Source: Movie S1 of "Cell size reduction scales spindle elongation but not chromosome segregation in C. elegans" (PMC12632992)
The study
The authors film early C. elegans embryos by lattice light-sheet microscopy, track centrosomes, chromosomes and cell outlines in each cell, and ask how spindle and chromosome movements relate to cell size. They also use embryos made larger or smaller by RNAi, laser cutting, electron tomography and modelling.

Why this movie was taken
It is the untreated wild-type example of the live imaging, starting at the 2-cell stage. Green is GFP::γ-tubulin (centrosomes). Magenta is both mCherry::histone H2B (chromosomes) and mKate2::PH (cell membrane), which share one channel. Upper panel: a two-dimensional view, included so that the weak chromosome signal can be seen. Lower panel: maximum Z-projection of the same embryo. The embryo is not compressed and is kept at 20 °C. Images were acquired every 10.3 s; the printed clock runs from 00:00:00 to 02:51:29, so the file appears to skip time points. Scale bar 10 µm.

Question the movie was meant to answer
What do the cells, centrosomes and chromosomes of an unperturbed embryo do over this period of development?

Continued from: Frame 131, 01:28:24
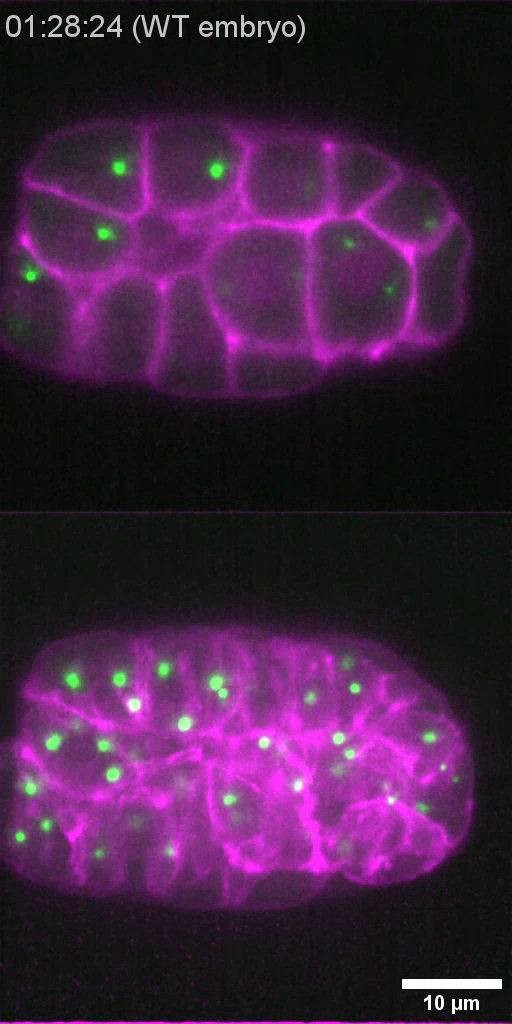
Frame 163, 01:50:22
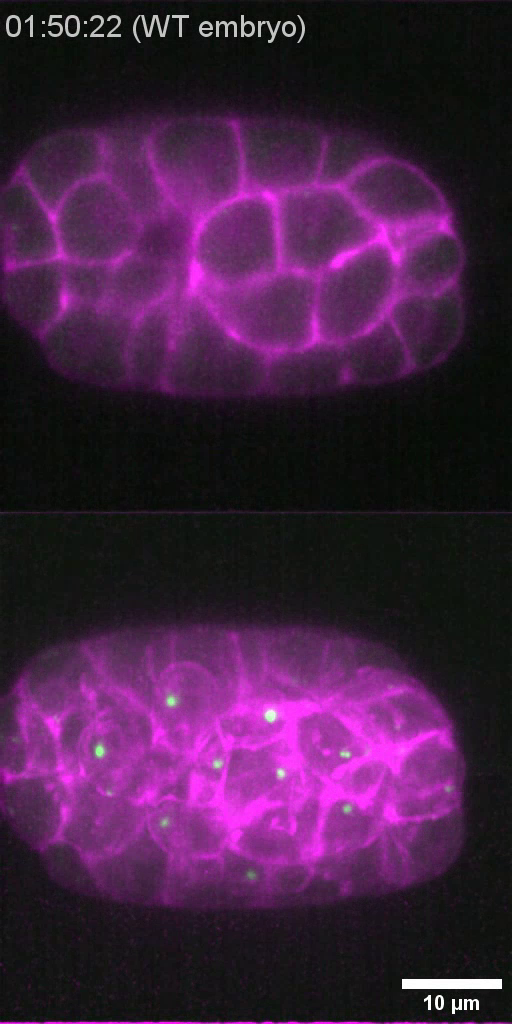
The gut precursors end their long interphase inside the embryo and divide to make four E cells, Ea about 3–4 minutes ahead of Ep. Their γ-tubulin foci grow strongly as the centrosomes mature, and each cell rounds up. Ea's focus is large and ragged at 1:35:57, Ep's at 1:39:23, suggesting that forces on the pericentriolar material are beginning to pull it apart. Ea is partitioned by 1:39:23. Ep's furrow cuts in from its posterior side at 1:42:49, probably driven by an actomyosin ring. By 1:50:22 the four daughters form a compact cluster bordered by other cells, supporting gastrulation.

In other work Ea and Ep divide left–right, so the embryo has probably rolled, and my dorsal–ventral labels are now unreliable.

AB's descendants go first: their foci peak around 1:31–1:36, then shrink as smaller cell profiles appear. A later set of foci, probably including MS descendants, brightens centrally by 1:42:49 and mostly fades by 1:50:22. Mitosis thus still runs in lineage-specific waves.

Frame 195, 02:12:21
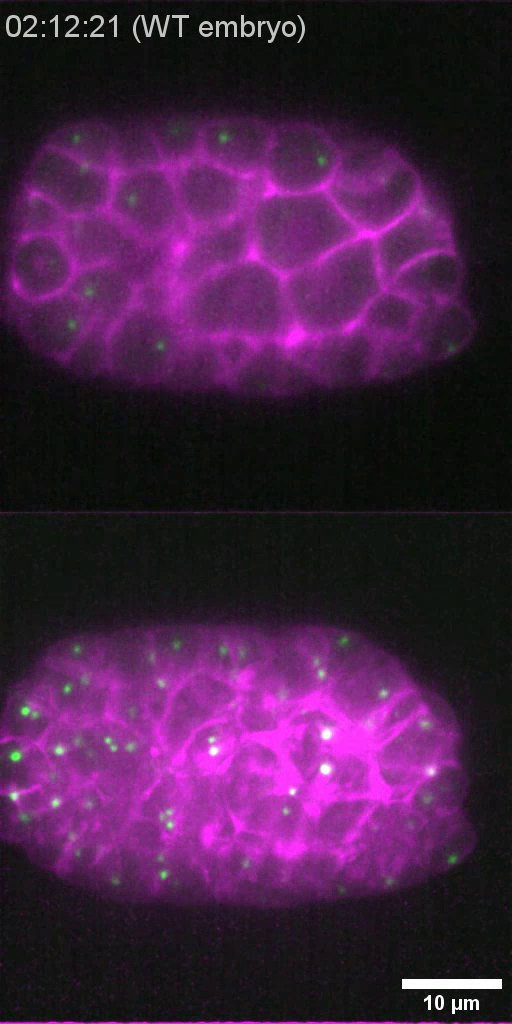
AB's descendants rest in interphase, then enter another mitosis together, probably taking them from 32 cells toward 64. Few γ-tubulin foci remain among them at 1:57:56. Many pairs appear by 2:01:22, peak around 2:04:48 and shrink by 2:12:21 as smaller cell profiles appear. AB mitoses have come near 0:25, 0:43, 1:04, 1:33 and now 2:05, so the cycle is lengthening. One peripheral cell, probably AB-derived, holds its poles about 5 µm apart until 2:06:10, with an H2B plate between them, then spreads them to 8 µm by 2:07:32 as it cleaves and to about 9 µm by 2:08:55. The poles of ABa and ABp were about 6–9 µm apart before anaphase and exceeded 15 µm in ABp, so spindles have shortened in these smaller cells.

The four E cells stay undivided, probably in a prolonged gut cycle. Their round cluster becomes irregular as dividing neighbours press in, and one leaves this plane. A close centrosome pair that projects over them enlarges and separates to 3–4 µm; the E cells in this plane hold no such foci, so it probably belongs to an overlying cell, perhaps an MS descendant.

At the posterior, foci brighten and a cell bulges beside a new notch, consistent with mitotic rounding or cleavage.

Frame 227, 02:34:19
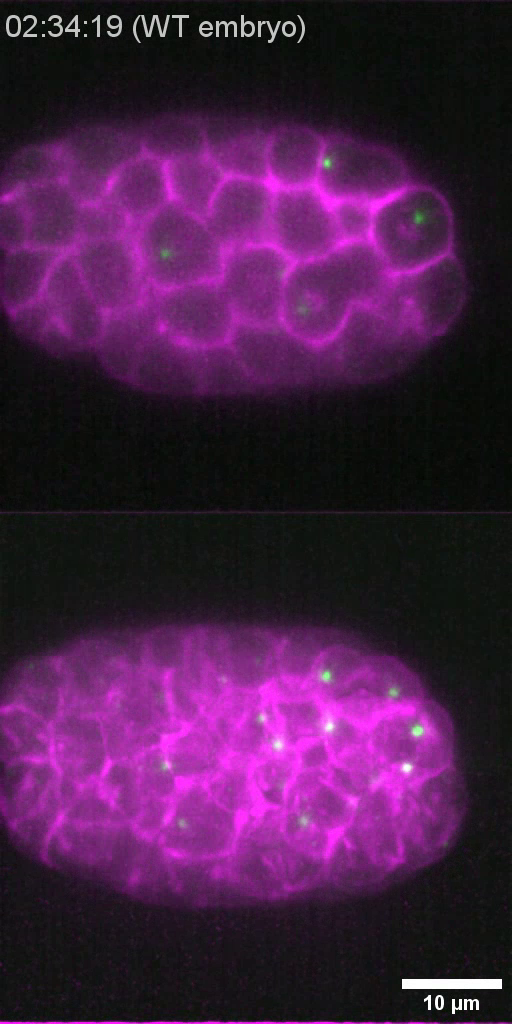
The gut lineage ends its long cycle: at least three of the four probable E cells enter mitosis, taking the gut toward eight cells about 50–55 minutes after Ea and Ep were in anaphase. Their γ-tubulin foci are faint at 2:23:20 and brighter by 2:26:46, with poles about 6 µm apart. H2B plates cross the spindles of the anterior cell and its neighbour at 2:29:31–2:30:12. By 2:30:53 the neighbour's plate has split into two masses about 3 µm apart, while the anterior cell's poles spread from 6 to 8 µm and then to about 10 µm by 2:32:16 as it elongates: anaphase in both. The posterior cell lags by one or two minutes, its plate still single at 2:31:34–2:32:16. By 2:34:19 smaller profiles replace the first two, while the posterior one has a waist and an H2B mass near one pole, suggesting late anaphase and cleavage. The fourth shows no spindle in this plane.

Before this, another wave, probably MS descendants, brightens centrally until about 2:20; posterior foci then dominate, perhaps C or D descendants. One posterior cell rounds up around chromatin, while its neighbour elongates between poles about 7 µm apart. AB's foci fade, consistent with interphase.

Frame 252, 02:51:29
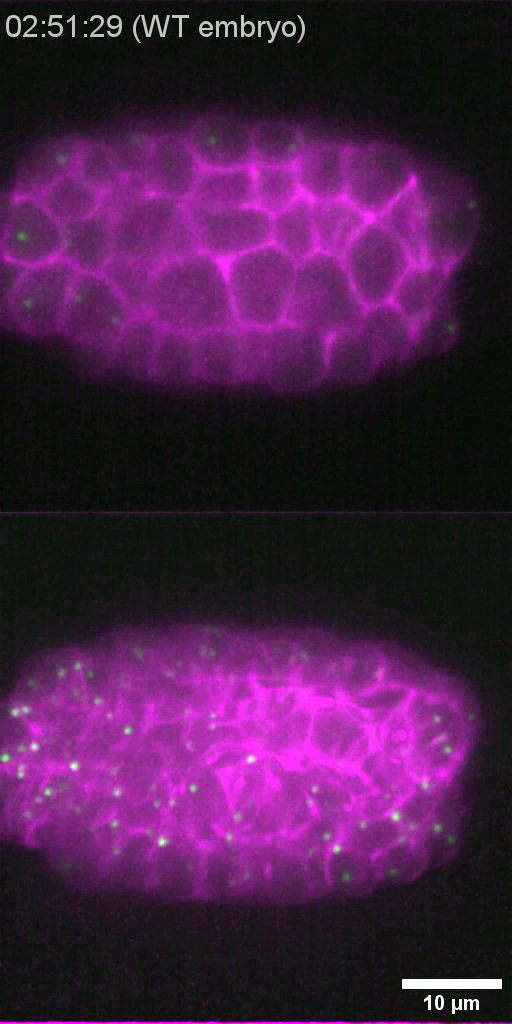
The AB lineage enters another near-synchronous mitosis, probably from 64 cells toward 128, while the gut cells return to interphase. γ-tubulin foci are sparse at 2:37:04, multiply across the surface by 2:42:34, peak near 2:46:00, then shrink, with many anterior foci persisting longest. This wave comes about 40 minutes after the last, against about 18 between the first two I listed, so the cycle is still lengthening.

One peripheral cell, probably AB-derived, keeps its poles about 5 µm apart until 2:44:37, when a faint H2B plate lies between them. The poles then spread to 6.5 µm at 2:46:00 and nearly 8 µm by 2:47:22 as a furrow pinches the cell, indicating anaphase and cleavage; its posterior neighbour rounds up slightly later. Both give way to smaller profiles. This spindle starts from a similar length to that of the AB cell at 2:05 but ends about 1 µm shorter, consistent with scaling to cell size, though one cell in projection is weak evidence.

The posterior gut cell seen dividing loses its waist, and the daughter in this plane loses its foci. It joins a row of large, closely packed cells without spindles, probably mostly gut. The posterior cell rounded around chromatin has probably divided by 2:42:34.

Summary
The embryo divides a fixed volume into ever smaller cells, each lineage on its own clock. In each cycle, centrosomes pair, gain γ-tubulin, position a spindle, separate in anaphase and lose γ-tubulin at exit; furrows follow, probably driven by actomyosin. AB divided at 8–10 min and P1 at about 9–11 min. At four cells, ABa and ABp led (about 23–27 min), then EMS (27–30) and P2 (31–34). AB descendants then divided in near-synchronous waves around 0:43, 1:04, 1:33, 2:05 and 2:46, with MS, E, C and P3 on separate schedules. P3 divided unequally near 1:04; MS's and then C's daughters followed near 1:14 and 1:24. Ea and Ep probably moved inward from about 1:20 during a long interphase, then divided at 1:36–1:43; probable gut cells divided again at about 2:30–2:34. By 2:51 the embryo holds many small cells, its AB wave is ending and the gut cells lack visible spindles. Lineage names after about 30 min are partly inferred from position and timing.

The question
Partly answered. Centrosome behaviour and cell division are clear: paired foci at 0:00, mature spindle poles at 23:51, staggered cycles at 38:58 and nearly synchronous AB centrosomes at 1:28:24. Anaphase poles spread from about 9 to 15 µm in AB, about 7 to 11 µm in an AB cell near 1:03, about 5 to 9 µm near 2:05, and about 5 to 8 µm near 2:46. Final length and elongation therefore both appear to fall as cells shrink, although projection and plane shorten some measurements. Chromosomes are seen only where a spindle lies in the plane: single plates split into two masses in P1 (8:45–9:26), ABa (22:29–23:10), two anterior AB cells (1:02:18–1:03:00) and a gut cell (2:30:12–2:30:53), each time as the poles spread. Elsewhere H2B is usually too faint to follow. One untreated embryo cannot separate cell size from lineage or developmental time.

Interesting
1. The polar body travels into AB's furrow, and an H2B-bright ball then persists in ABp (23:51), probably its daughter (38:58) and an AB descendant (1:07:48). This suggests engulfment and slow clearance, and other work finds that AB cells normally engulf the second polar body [PMC11581207]; I am fairly sure. Phagosome and lysosome markers, with three-dimensional tracking, would test it.

2. The AB cycle lengthens: intervals between waves are about 18, 21, 29, 32 and 41 min, a factor of about 1.23 per division. In other work AB cycle time rises with volume to the power of about −0.27, or 1.21 per halving [PMC4309120], so the slowing is close to normal and needs no light damage to explain it. Its cause is unknown; a falling supply of maternal cell-cycle factors or a stronger replication checkpoint are candidates. Checkpoint RNAi and size-altered embryos would help separate these.

3. γ-tubulin foci shrink between matched mitotic waves: the half-maximum width of the largest foci is at least 1.8 µm in the first half hour, about 1.1 µm near 2:05 and 0.9 µm near 2:46. Centrosome size therefore seems to fall with cell volume, perhaps through a limited supply of a key component, as proposed for early C. elegans embryos [PMC10898259]. I am moderately sure, since depth and lineage also matter. Bleach-corrected volumes in large and small embryos would test it.

